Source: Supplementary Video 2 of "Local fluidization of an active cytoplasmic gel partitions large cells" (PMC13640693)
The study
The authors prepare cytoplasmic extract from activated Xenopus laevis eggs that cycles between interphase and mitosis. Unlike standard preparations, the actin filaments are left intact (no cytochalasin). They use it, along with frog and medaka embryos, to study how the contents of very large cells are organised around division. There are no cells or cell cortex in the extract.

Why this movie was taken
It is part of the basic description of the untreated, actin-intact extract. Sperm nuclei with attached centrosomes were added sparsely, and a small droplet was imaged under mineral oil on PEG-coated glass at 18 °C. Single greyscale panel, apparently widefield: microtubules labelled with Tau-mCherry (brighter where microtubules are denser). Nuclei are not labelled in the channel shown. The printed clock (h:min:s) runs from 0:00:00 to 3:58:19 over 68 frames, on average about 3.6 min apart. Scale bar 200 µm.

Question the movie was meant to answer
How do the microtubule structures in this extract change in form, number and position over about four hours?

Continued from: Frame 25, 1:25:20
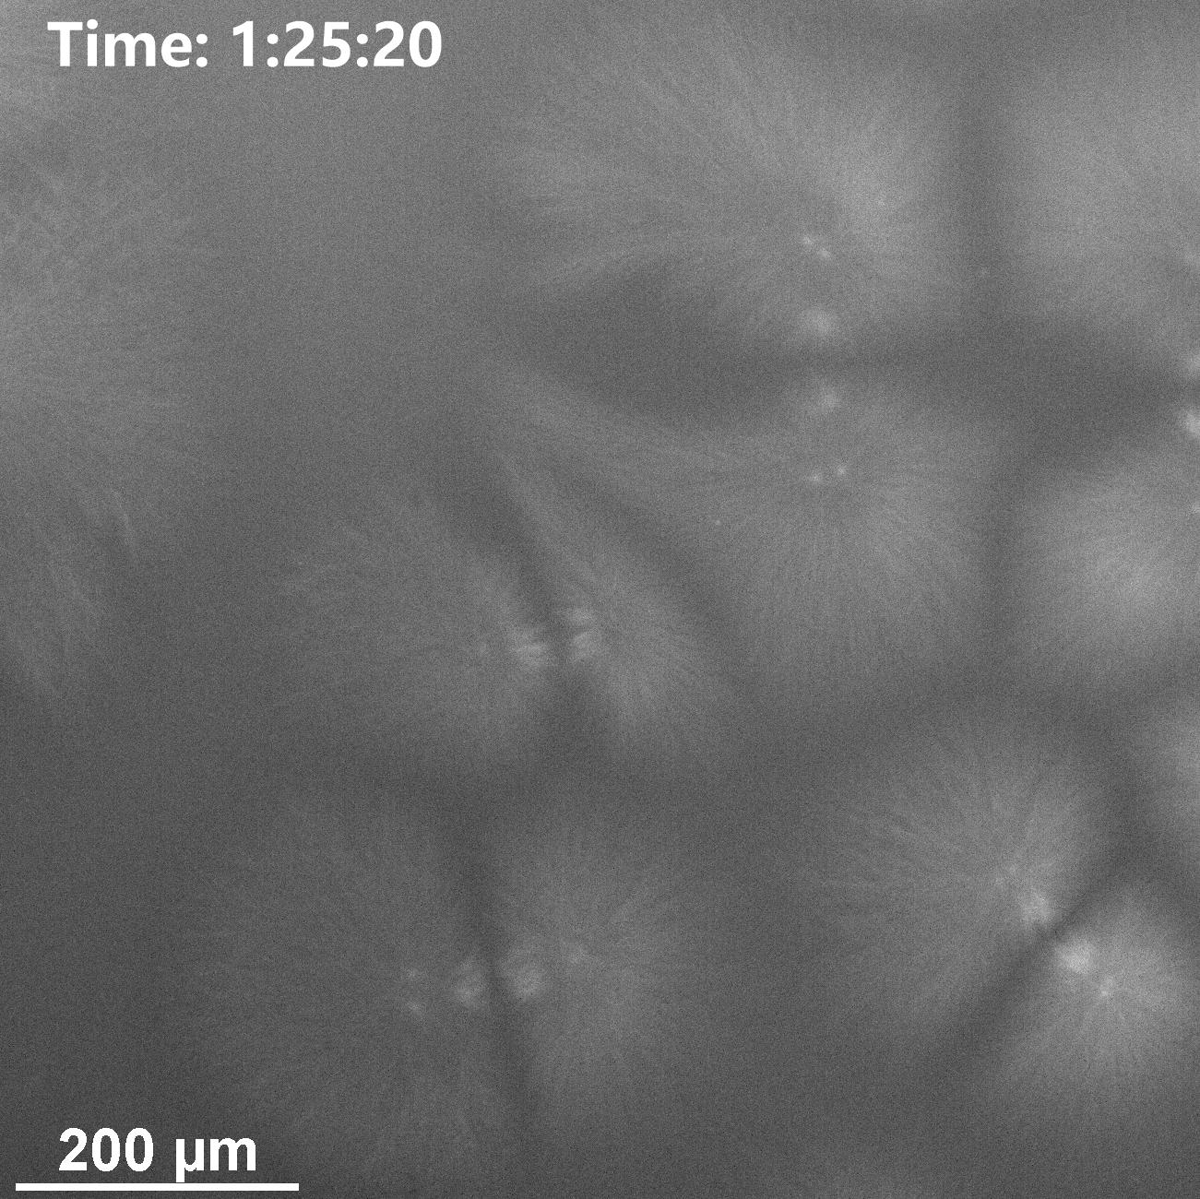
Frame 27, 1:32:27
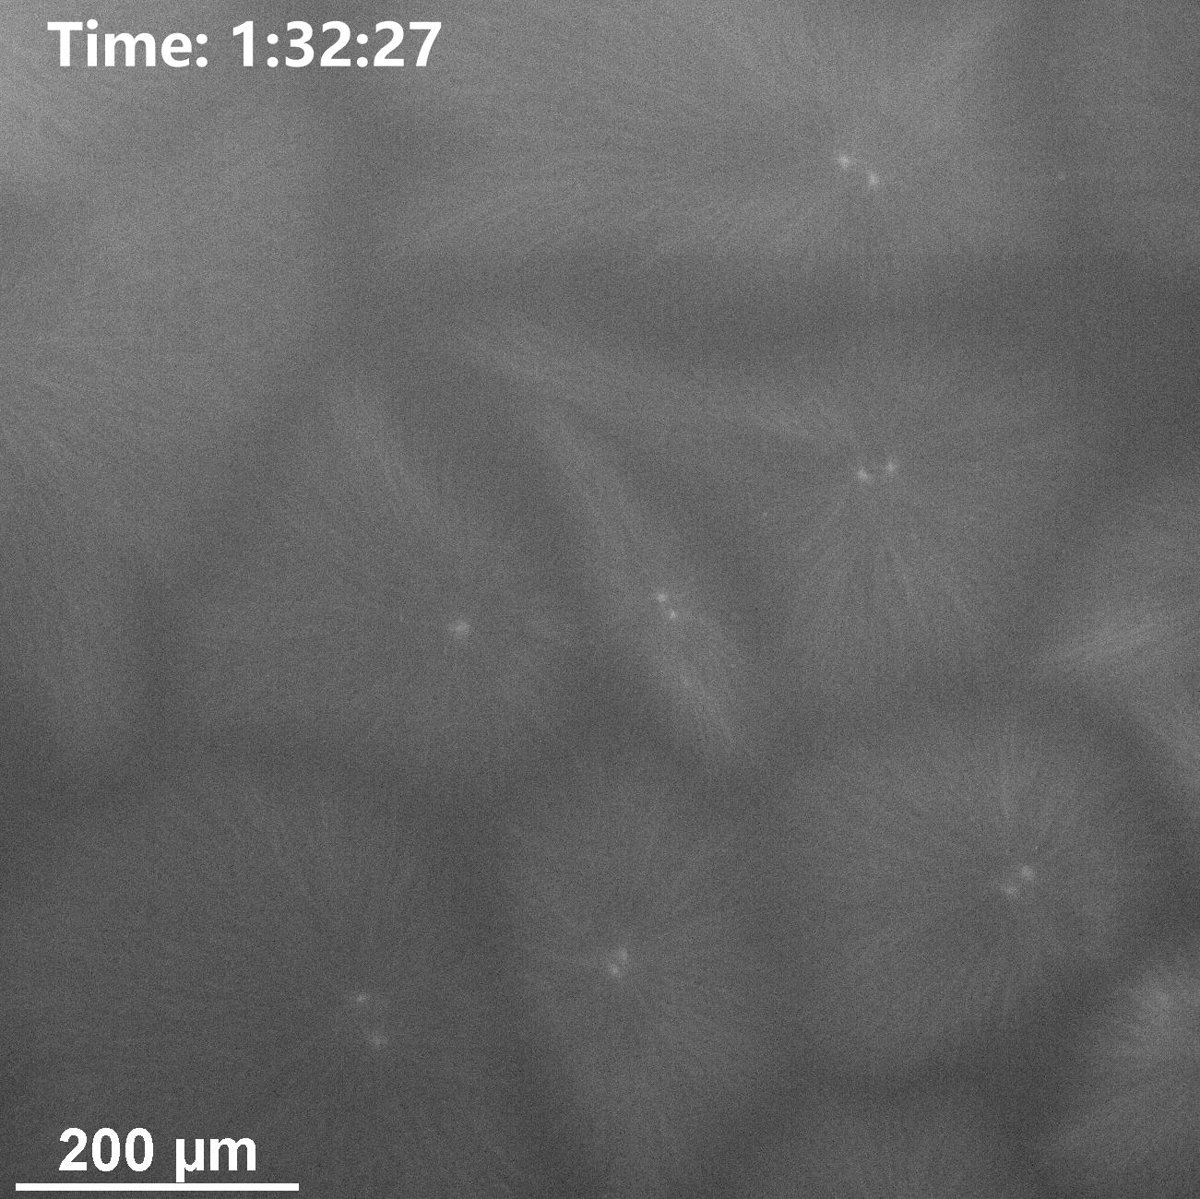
The extract stays in interphase, and its sister asters keep moving apart as the second-cycle array spreads into elongated compartments. Leading poles separate from about 161 to 196 to 213 µm, slowing in the second half, whereas lower-left poles go steadily from 117 to 181 µm. Midzone remnants dim and vanish about 11 min after the split midzones appeared, as in the first cycle.

Bulk flow again carries asters. The leading lower centrosomes and a speck in their aster both shift about 34 µm right, while the speck in the upper seam travels about 87 µm up and right, farther than the nearby centrosomes. Inward mitotic drift followed by interphase spreading has now occurred twice, suggesting cell-cycle-regulated actomyosin contraction, although actin is unseen.

The delayed centre's right aster becomes a narrow stream roughly 275 µm long, probably confined or sheared by neighbours. Its centrosomes have split along that stream, and the lower-right pair lies across its old spindle. Lower-left spacing reaches 31 µm.

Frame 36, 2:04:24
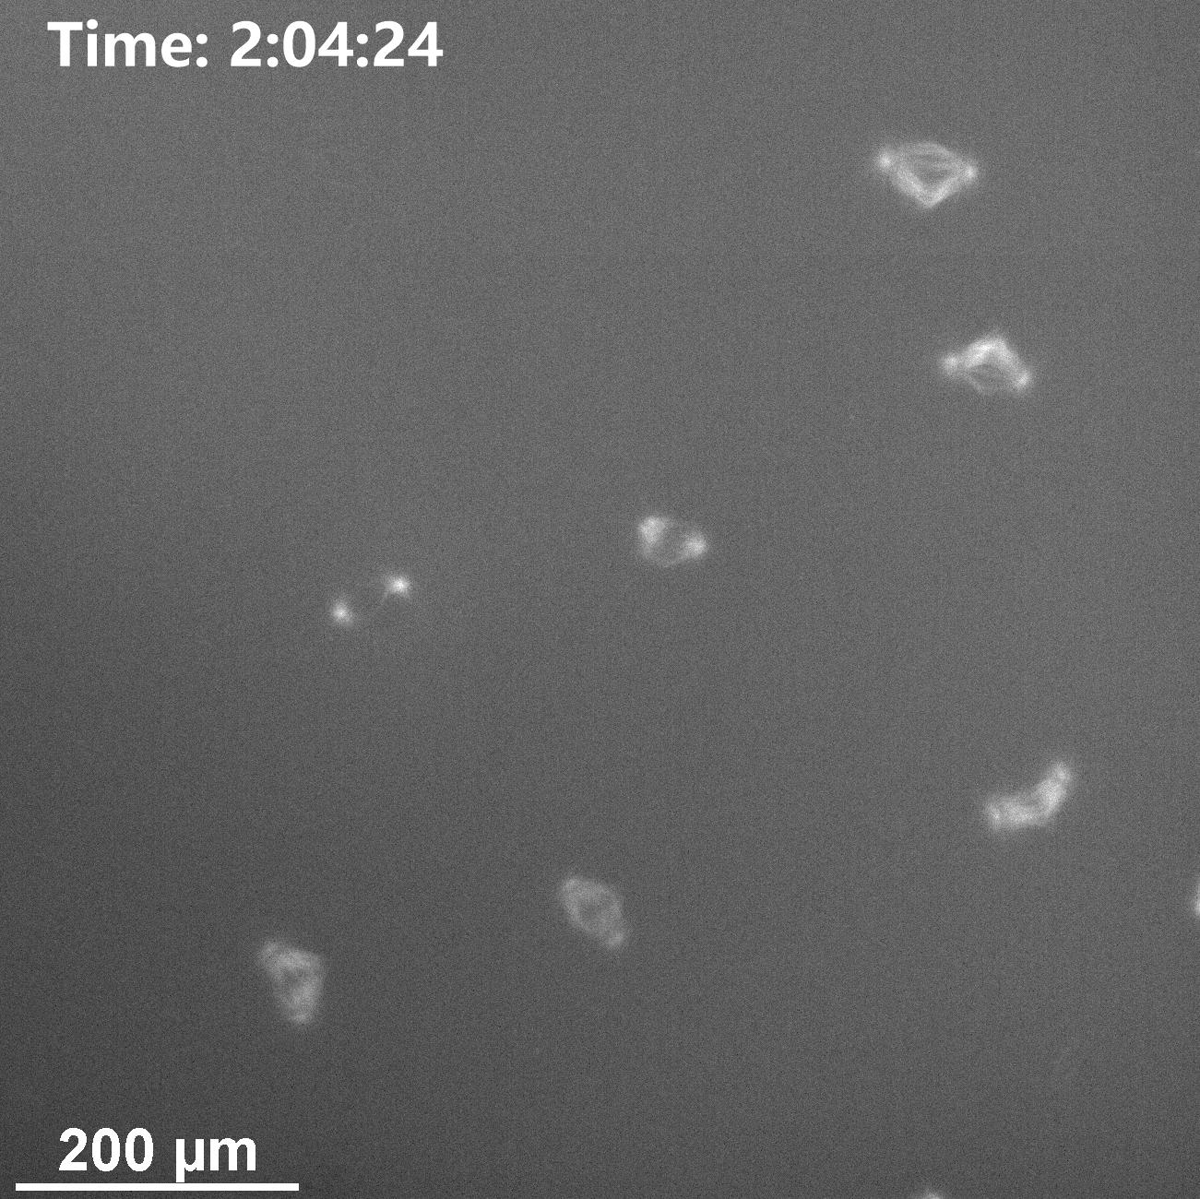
The extract completes its second interphase and enters a third mitosis, clearing aster microtubules throughout the field. The top centre switches first: at 1:53:48 bright poles flank its nucleus while the others keep asters. That stage came about 50 min earlier in the previous cycle. By 2:00:52 only the delayed lineage's left daughter retains an aster around its dark nucleus; by 2:04:24 it has two small asters about 45 µm apart and no spindle, much like its parent. It may have inherited a defect, or simply lie late along the mitotic wave.

Five of the other six centres form spindles about 50–60 µm between poles, little shorter than at a similar stage of the second mitosis. Some are hollow or bent, perhaps still assembling, and the sixth, the delayed lineage's right daughter, follows with poles only about 36 µm apart. The leading daughters make their predicted 90° turn, but both delayed daughters align roughly with the line joining them, so the turn is not universal.

Leading sisters, spread about 200 µm apart, converge to 150 µm during mitotic entry, again suggesting cell-cycle-regulated contraction, although actin is unseen.

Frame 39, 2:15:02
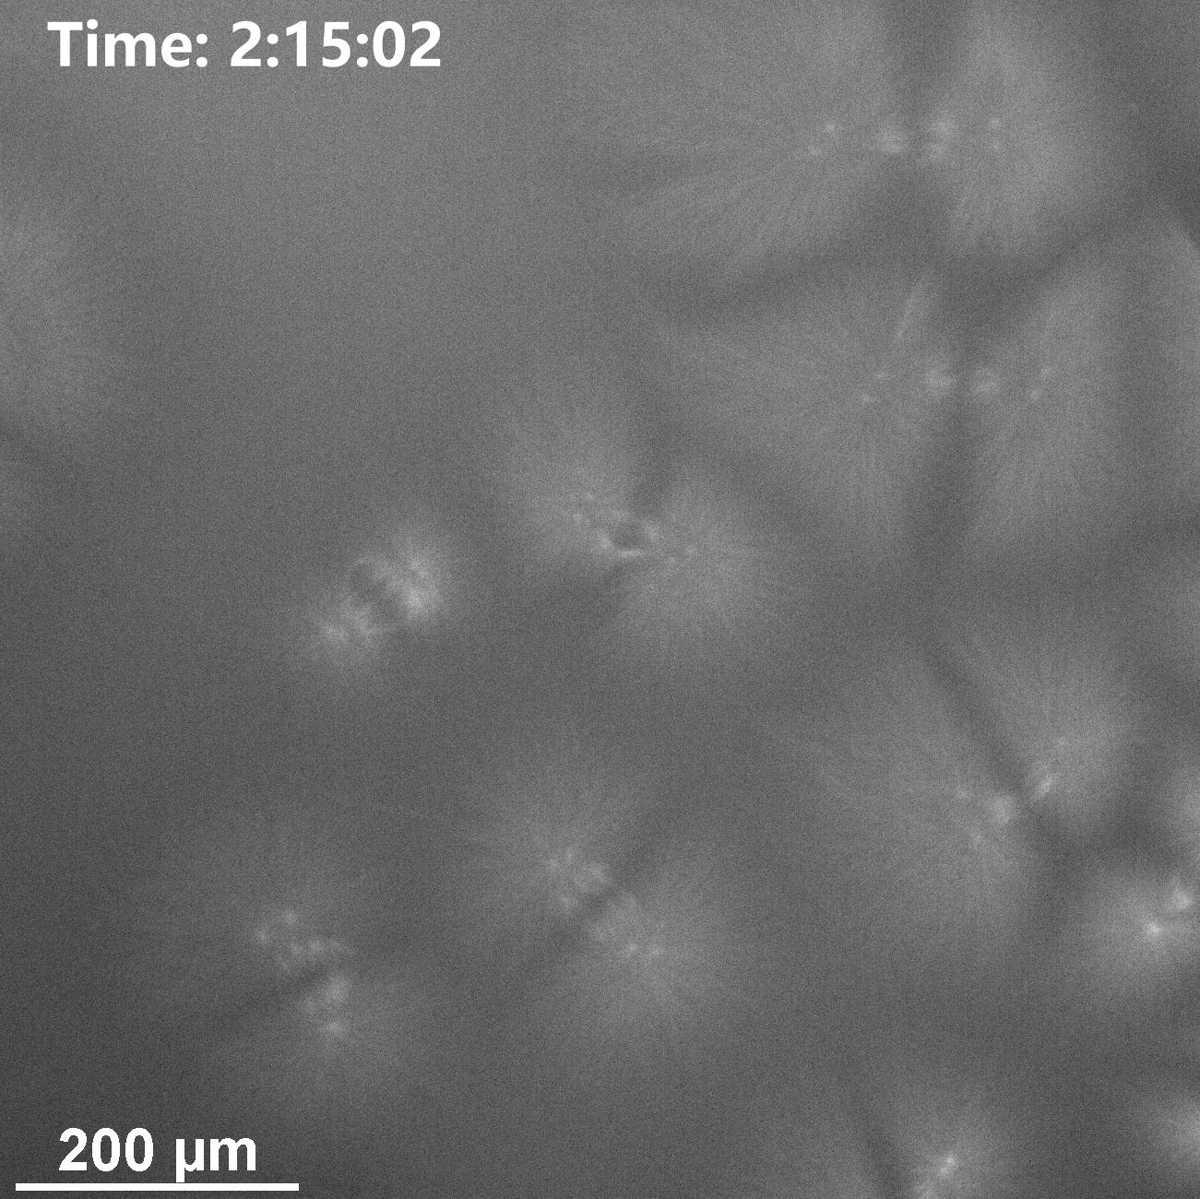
The extract completes its third mitosis and re-enters interphase, in the same order in which it entered. At 2:07:58 spindles are still compact. Six fully visible ones span about 53–62 µm between poles, against 65–77 µm just before exit in the second mitosis, and each carries roughly 40% less Tau-mCherry. Limiting components shared among more spindles could explain both, though bleaching may add to the dimming. By 2:11:30 the two top spindles carry asters while the lower ones have only polar tufts, and by 2:15:02 asters are growing at every centre. Poles of the top spindle separate from about 63 to 85 to 121 µm. Its exit comes about 53 min after the leading centre's second, so the oscillator has not slowed.

The delayed centre repeats its parent's course: microtubules outline a round body, fill it by 2:11:30, then sprout asters, now the smallest in view. This favours late assembly with a clock that does not wait, though irregular dark areas between its asters leave segregation uncertain.

The lower-right spindle stays bent into early aster growth, so its shape was not merely unfinished assembly. Microtubule-poor planes divide most sister asters, and top centrosome pairs, about 20 µm apart, again lie across the old axis. Drift is modest.

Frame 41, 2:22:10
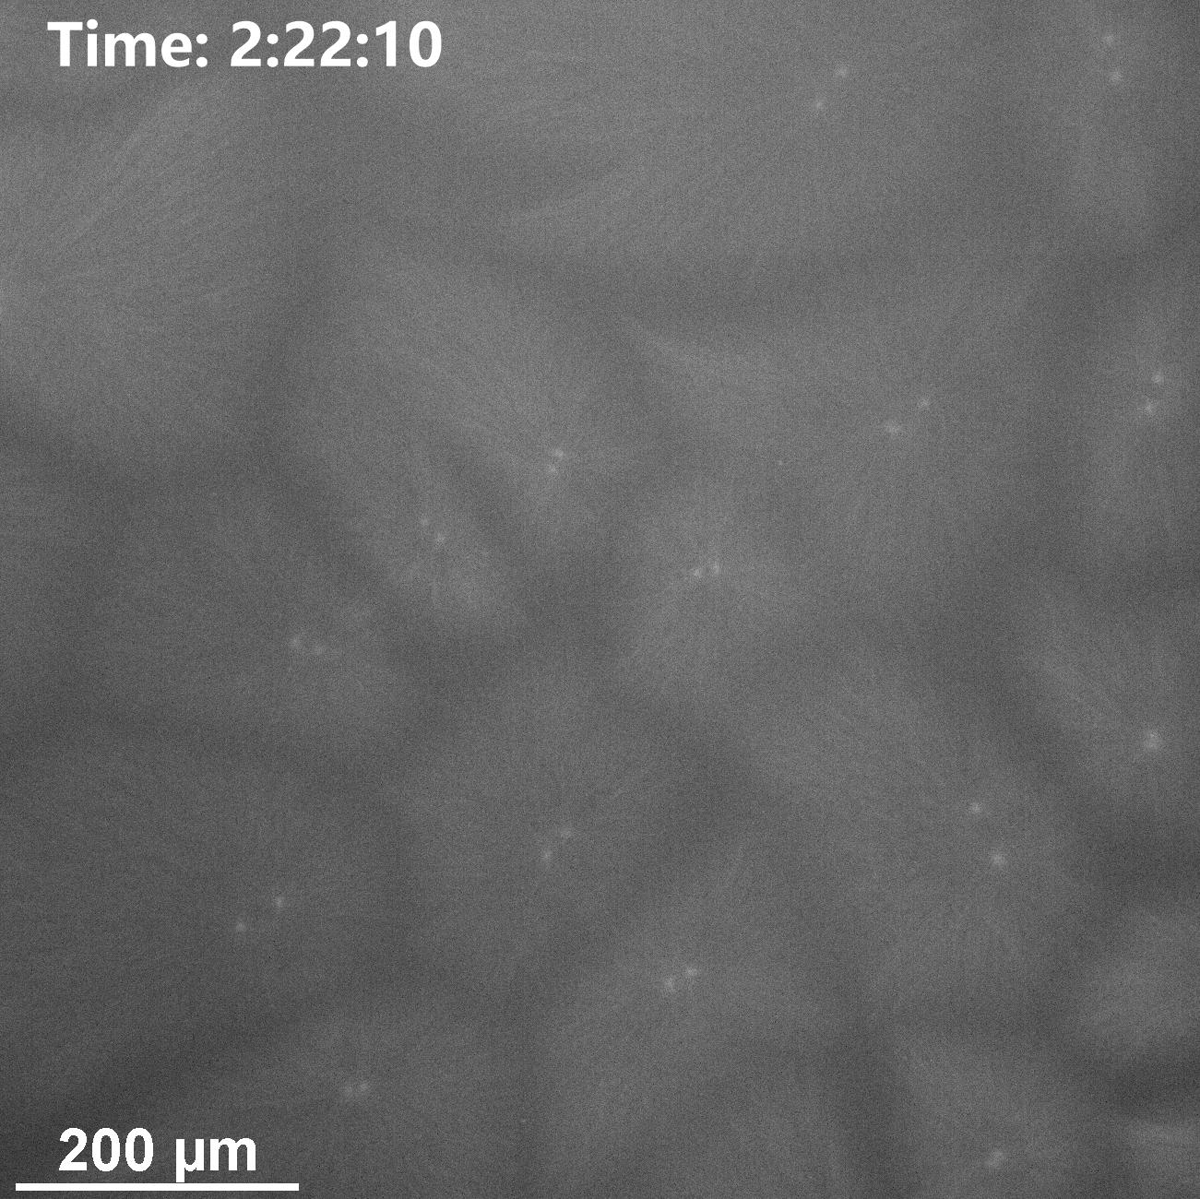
The extract is now in its third interphase throughout, and seven mitotic centres have become fourteen asters that tile the field. Growing microtubules fill the last open cytoplasm, including a large aster entering from the left at roughly 15 µm/min. Microtubule-poor seams outline polygons between sisters and non-sisters alike, and aster contrast falls as microtubules spread.

Sister poles separate fast, then more slowly at the top, from about 121 to 166 to 200 µm. Lower pairs reach roughly 130–140 µm, and midzone remnants have almost vanished. The rightmost centres move 80–95 µm while their left sisters shift about 30–35 µm, so interphase spreading recurs for a third time, again suggesting regulated actomyosin flow with actin unseen.

The delayed centre's poles, about 120 µm apart, each carry a centrosome pair. Its centrosome cycle therefore kept pace despite late assembly, though its upper aster is narrow, probably squeezed by its neighbour. Thirteen daughters show resolved pairs, mostly steep to the old axis, predicting another turn.

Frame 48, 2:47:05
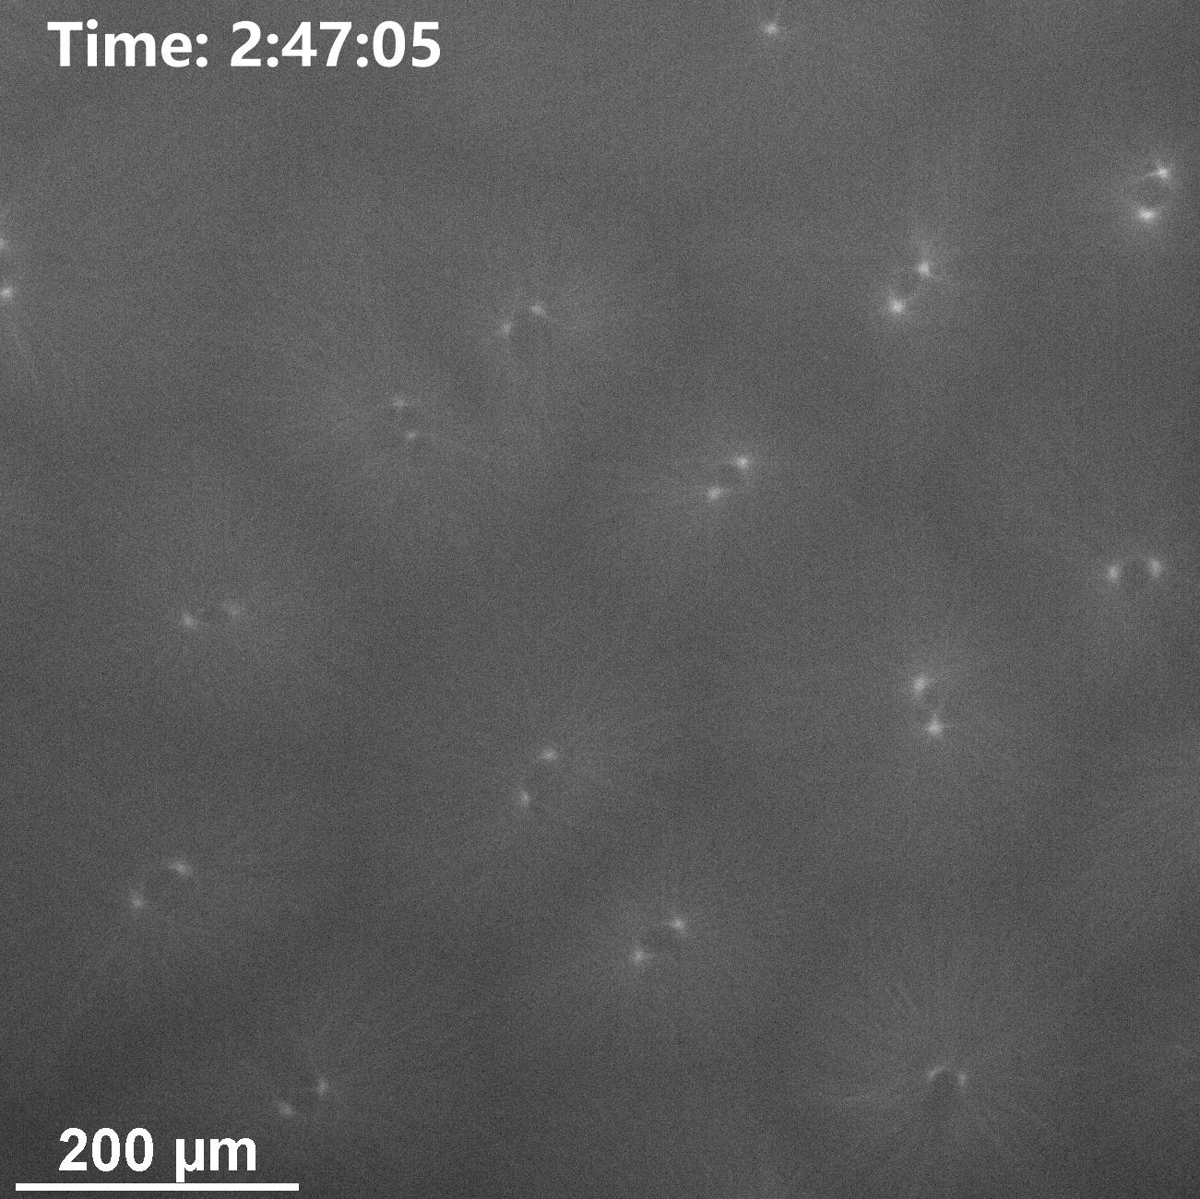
The extract spends the rest of its third interphase preparing nuclei and centrosomes, then begins a fourth mitosis. Microtubule-poor seams fade by about 2:40, and dark, nucleus-like bodies become clear beside the centrosome pairs. Many pairs widen to about 25–39 µm, and the one unresolved at 2:22:10 now flanks a round nucleus, so its centrosomes had duplicated too. The lowest-right pair still sits only 20 µm apart on one side of its nucleus.

By 2:47:05 upper-right centres have bright, compact poles with few long microtubules, while left and lower ones keep faint asters. That stage recurs about 53 min after the third cycle's, so the clock stays near 50–57 min. The delayed centre's two daughters still keep asters, but so do their neighbours on the left and below, so this moment cannot separate an inherited delay from a late position in the mitotic wave.

Right-hand asters first drift out of view, then return inward and up from about 2:36, while many others also move upward, up to 100 µm. This again fits bulk flow, possibly actomyosin-driven.

